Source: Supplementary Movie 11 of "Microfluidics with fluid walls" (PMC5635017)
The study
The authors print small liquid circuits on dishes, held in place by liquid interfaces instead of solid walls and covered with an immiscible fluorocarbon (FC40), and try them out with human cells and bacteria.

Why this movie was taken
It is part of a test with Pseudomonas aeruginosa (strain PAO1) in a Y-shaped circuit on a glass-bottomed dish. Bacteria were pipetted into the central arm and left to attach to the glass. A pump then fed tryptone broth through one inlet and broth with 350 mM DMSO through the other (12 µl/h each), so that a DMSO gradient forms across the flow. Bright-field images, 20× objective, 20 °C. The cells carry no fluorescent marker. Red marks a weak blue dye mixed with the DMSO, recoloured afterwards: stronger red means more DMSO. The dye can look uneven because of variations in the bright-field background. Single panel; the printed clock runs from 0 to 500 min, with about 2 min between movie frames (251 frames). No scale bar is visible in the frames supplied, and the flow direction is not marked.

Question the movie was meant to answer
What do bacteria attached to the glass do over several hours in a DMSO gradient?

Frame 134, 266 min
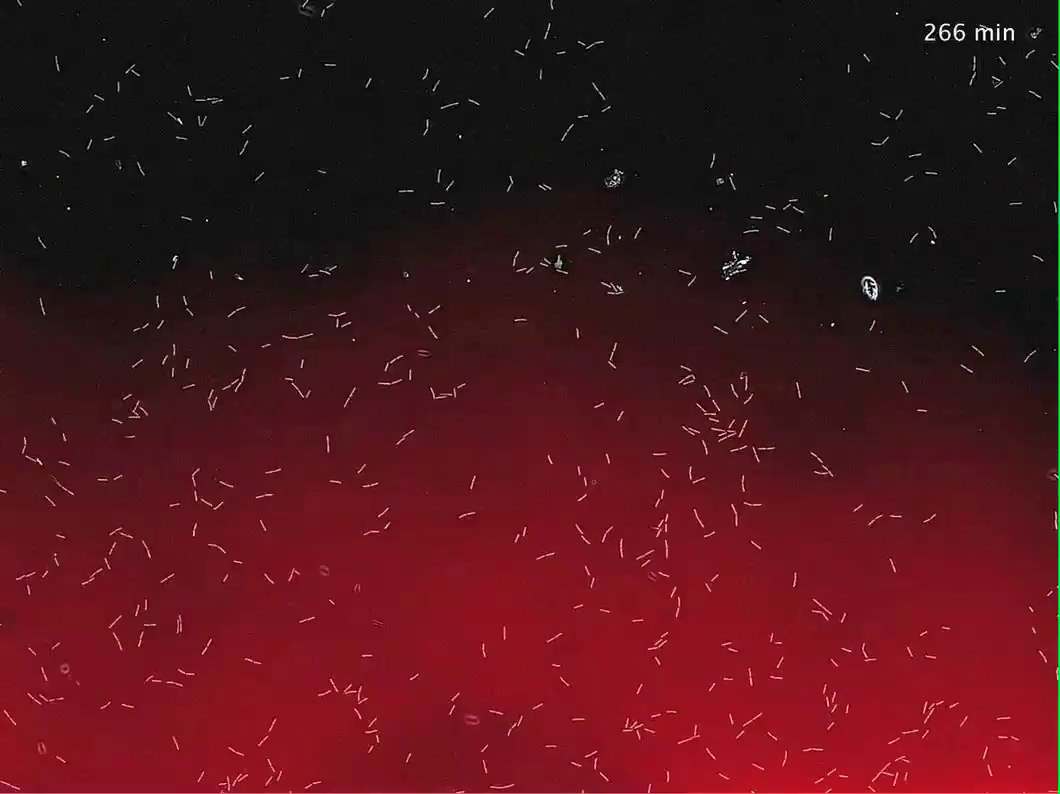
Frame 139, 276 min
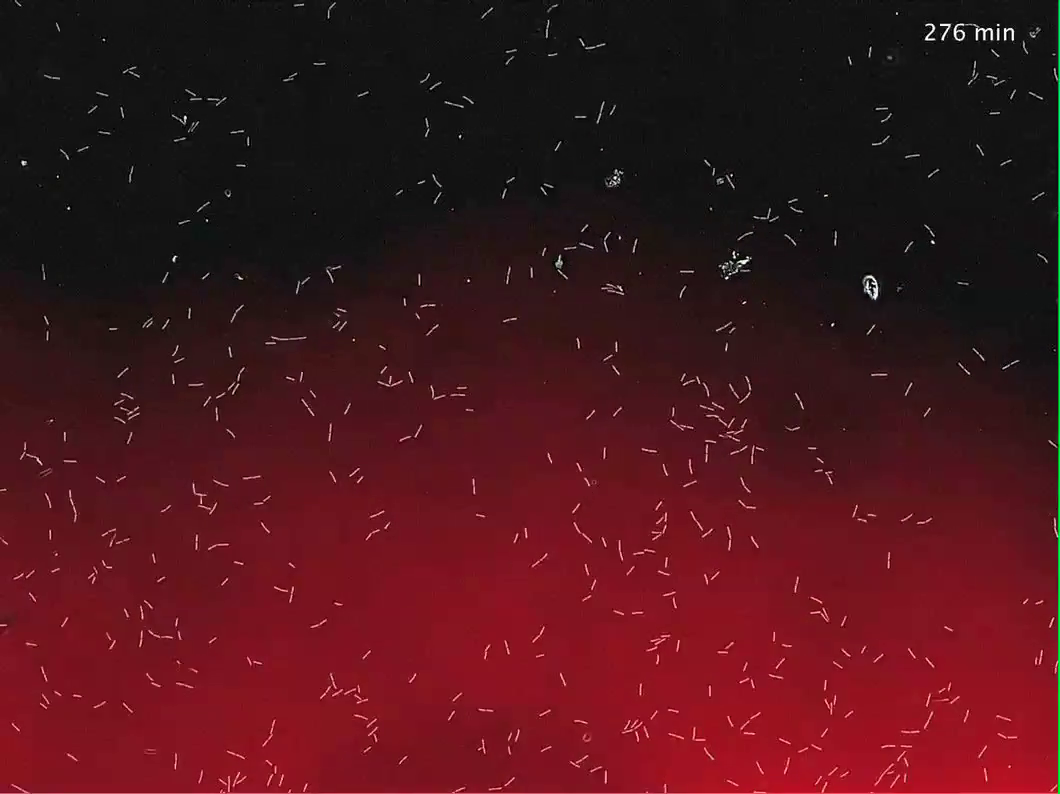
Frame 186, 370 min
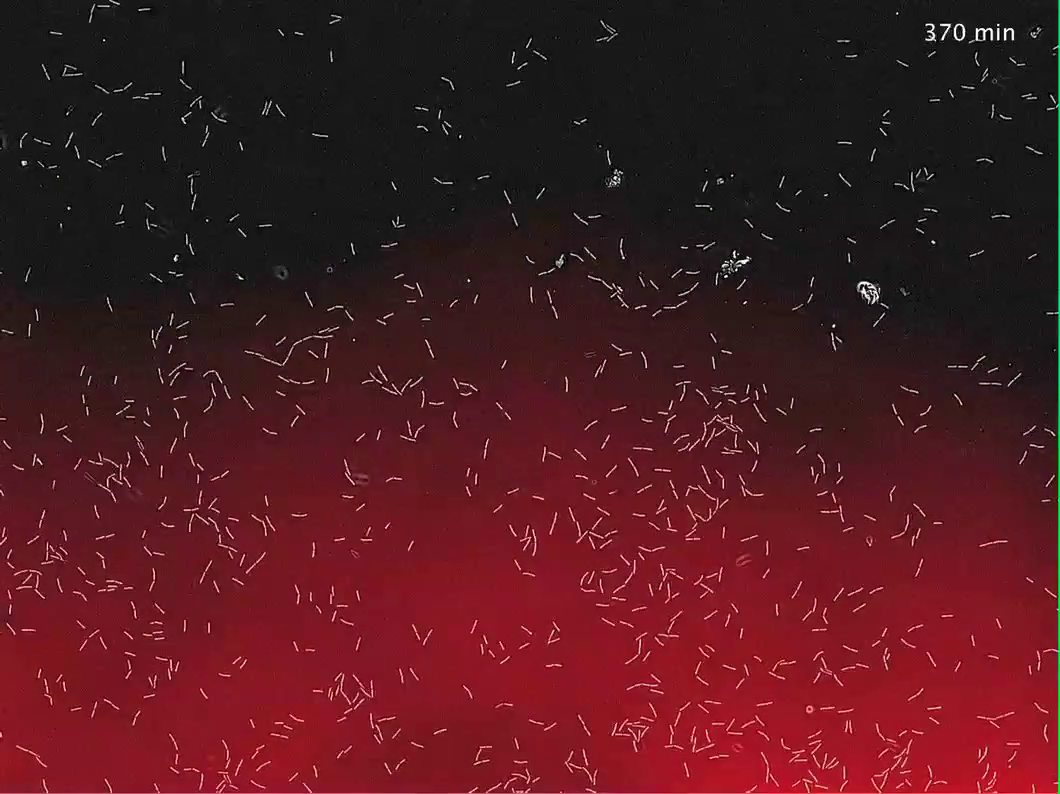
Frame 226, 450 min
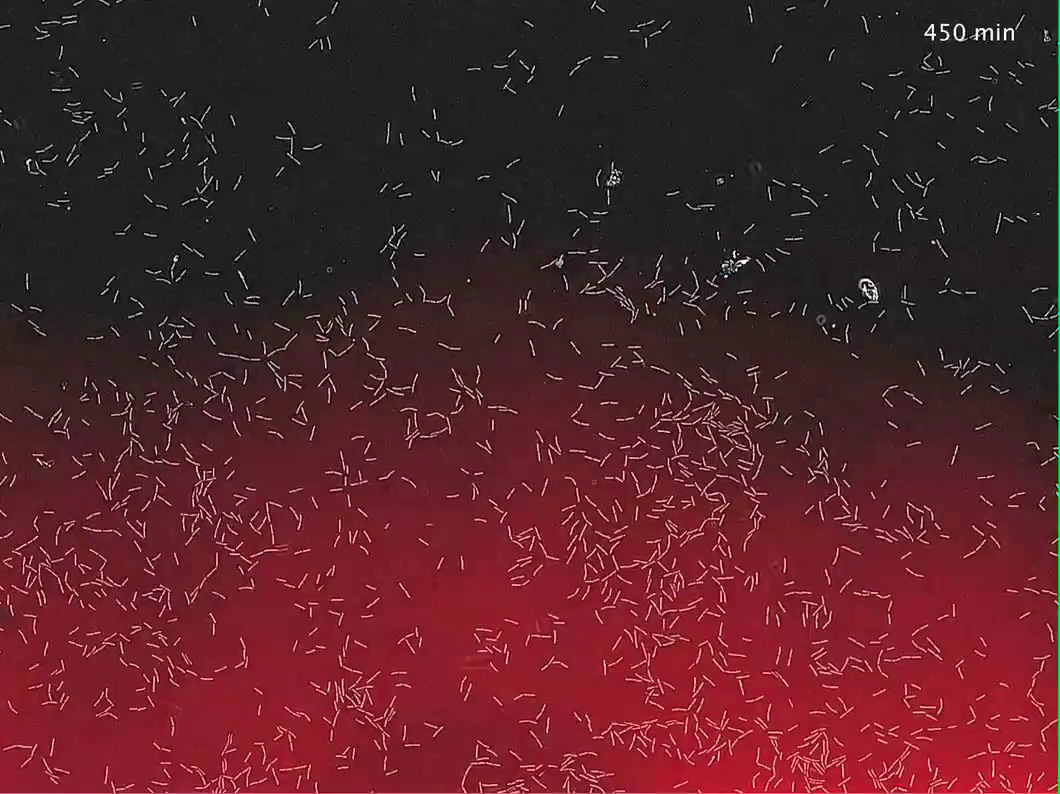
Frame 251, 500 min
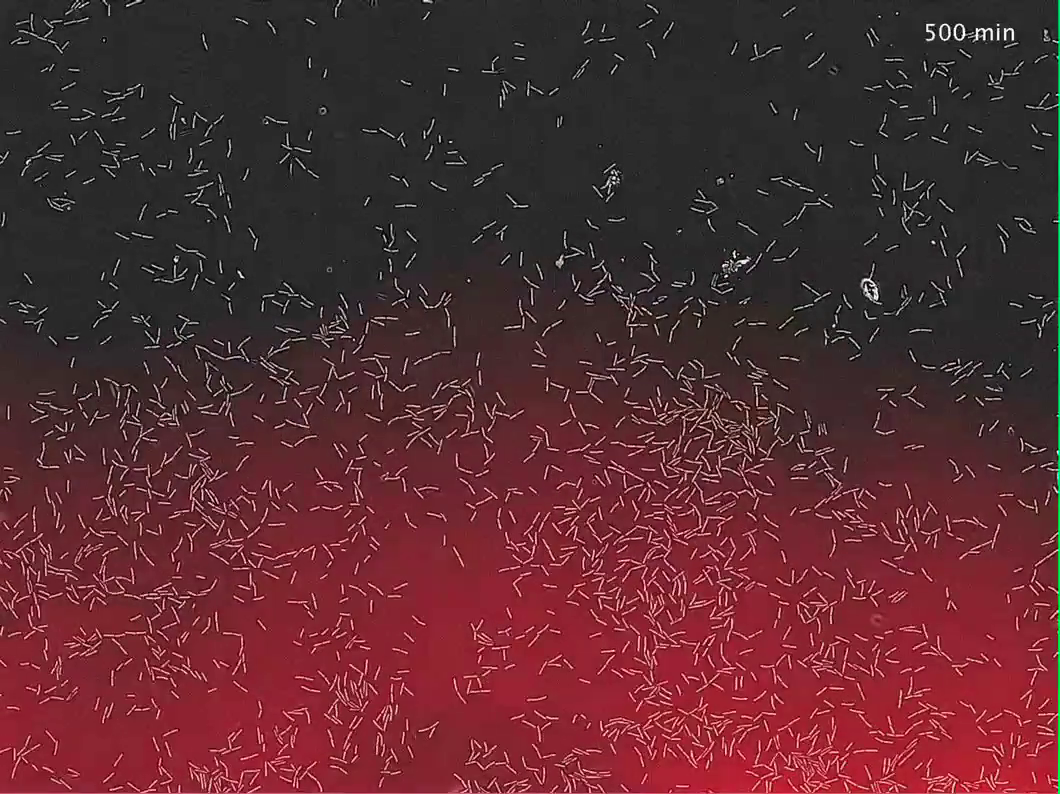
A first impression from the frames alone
The up-gradient bias disappears or reverses in strong DMSO while it persists in low DMSO. Up to 276 min the lean is similar in all parts of the gradient. By 370 min it has nearly gone in strong DMSO, and later about two-thirds of the few movers there go down the gradient, while in low DMSO three-quarters to four-fifths still go up. A general loss of sensing would affect both places. Possible causes are crowding pressure, adaptation or a cue too flat to read, a secreted or consumed chemical that makes crowded ground less attractive, or a preferred DMSO level. Few cells move in strong DMSO, so the reversal is less certain than the loss of bias.

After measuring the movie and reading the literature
Bacteria stop climbing once in strong DMSO
Bacteria crawling on glass head towards DMSO everywhere for about four hours, but then those in strong DMSO lose that preference and slightly more of them crawl back than on, while those in weak DMSO keep climbing to the end.

Pseudomonas aeruginosa pull themselves over glass with pili and, in this circuit, climb a DMSO gradient. The first reader saw the climb fail late in strong DMSO but not in weak. I located rods in every frame and tracked them.

The tests that would settle the cause (no-DMSO control, low seeding, fresh cells added late, faster flow) cannot be run: no other movie described shows bacteria, and this is one field.

What is seen: early, 85 of 102 moving tracks in strong DMSO go up-gradient. From 328 min only 83 of 198 do, while in low DMSO 177 of 230 still climb; the two late zones differ at p=1e-13. The middle is neutral (142 of 271). So this is not a general loss of sensing. The change in strong DMSO falls between about 264 and 296 min.

The reversal below one half is weaker: p=0.027 per track, losing significance at stricter movement thresholds (28/73, p=0.060; 16/42, p=0.16), absent at 378-438 min (47/99), and significant only in the right half of the field. It weakens with a locally smoothed dye map but not with plane or quadratic fits.

Some simple causes are unlikely. The dye slope in the strong zone did not change, if dye reports DMSO. Non-movers do not drift down-gradient. Cells with no neighbour centre within 16 px go up in 4 of 20 tracks, against 46 of 61 in low DMSO (p=3e-5). Yet 16 px is about one cell length, and at 25 px only five tracks remain, so contact is not excluded.

The cause is untested. I favour, at about 45%, an opposing cue made by the dense DMSO-side population: that side crowds most, the next rows follow later (36/107 up by 438 min), and cells there turn back most when denser ground lies ahead. This species is repelled by its own supernatant and drawn to tryptone (PMC9734745). Against it, local density has no effect once position is included, hardly any in low or middle DMSO, and rows 395-510 never reverse. A preferred level or desensitisation to DMSO remains open.

The paper plots a pooled decline to about 1.5 and blames crowding. My pooled 1.7 agrees but averages 4.9 in low with 0.7 in strong. I found no spatial split in Fig. 5, Supplementary Fig. 8 or the passages read elsewhere; the 2016 original could not be opened.

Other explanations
1. Preferred DMSO level, or slow desensitisation after hours in strong DMSO (about 27%). For: position predicts better than density; at higher succinate background correct reversals are rarer (PMC11371657). Against: the same place gave 85/102 tracks up early; desensitisation alone gives one half, not less, though the reversal is weak enough that one half is nearly allowed. Not separable from density and position in one field.
2. Growth pushing, contacts, jamming as main cause (about 18%). For: mobility falls with crowding; movers have somewhat fewer neighbours ahead than behind; the source blames crowding. Against: non-movers show no down-gradient drift; axis-aligned moves give 0.39 [0.32-0.46]; cells with no other cell centre within 16 px: late strong 4/20 tracks up (p=0.012), late low 46/61, difference p=3e-5. But 16 px is only about one cell length; stricter isolation runs out of cells: 20 px 2/11 (p=0.065), 25 px 1/5, 30 px 1/1. So contact is made unlikely as sole cause, not excluded.
3. Cue too flat (about 5% as sole cause). Dye slope in the strong zone is shallower than mid-gradient but the same early and late. DMSO itself was not measured.
4. Gradient drifting in time (about 5%). The red edge recedes about 80 px and strong-side red falls 147 to 115; partly display scaling, since background brightens.
5. Tracking or selection artefact of the loss (<5%). Low DMSO in the same frames is a positive control, but it is less crowded, so linking errors could dilute bias more in strong DMSO; they cannot by themselves push it below one half. Eight isolated late windows track correctly by eye.

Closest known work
Nearest opened: PMC5635017 (source): same experiment and the pooled decline. New here: the decline is confined to middle and strong DMSO, with a modest reversal in strong.
PMC9734745 Suicidal chemotaxis in bacteria (passages opened): twitching cells repelled by cell-free supernatant, drawn to tryptone, bias decays as the surface crowds; one imposed opposing gradient makes bias switch with time. Differs: imposed competing gradients and antibiotics; no spatial loss at the top of a single attractant gradient in the passages read.
PMC11371657 (passages opened): correct reversals rarer at higher succinate. Differs: succinate; no late reversal in the passages read.
PMC4988597 (PNAS 2016, the PDMS original): could not be opened, so it may report this.
PMC5578741 (abstract only): E. coli thermotaxis inverts after adaptation; different cue and motility.

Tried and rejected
Blob segmentation merged touching cells, replaced by a rod filter; its first version gave no output. Midpoint-assigned windows can be biased by a density gradient; start-assigned ones give the same result. Flat cue: slope unchanged. Pushing drift of non-movers: none down-gradient. A strongly smoothed local dye map weakens the late strong reversal to 0.46-0.49; that map follows uneven background, and plane to cubic fits give 0.39-0.43, the cubic with a CI of 0.36-0.49 or 0.34-0.47. Local density as the sole variable: rejected. A clean front sweeping through the whole gradient: not supported, so dropped. Reversal among clearly isolated cells: too few.

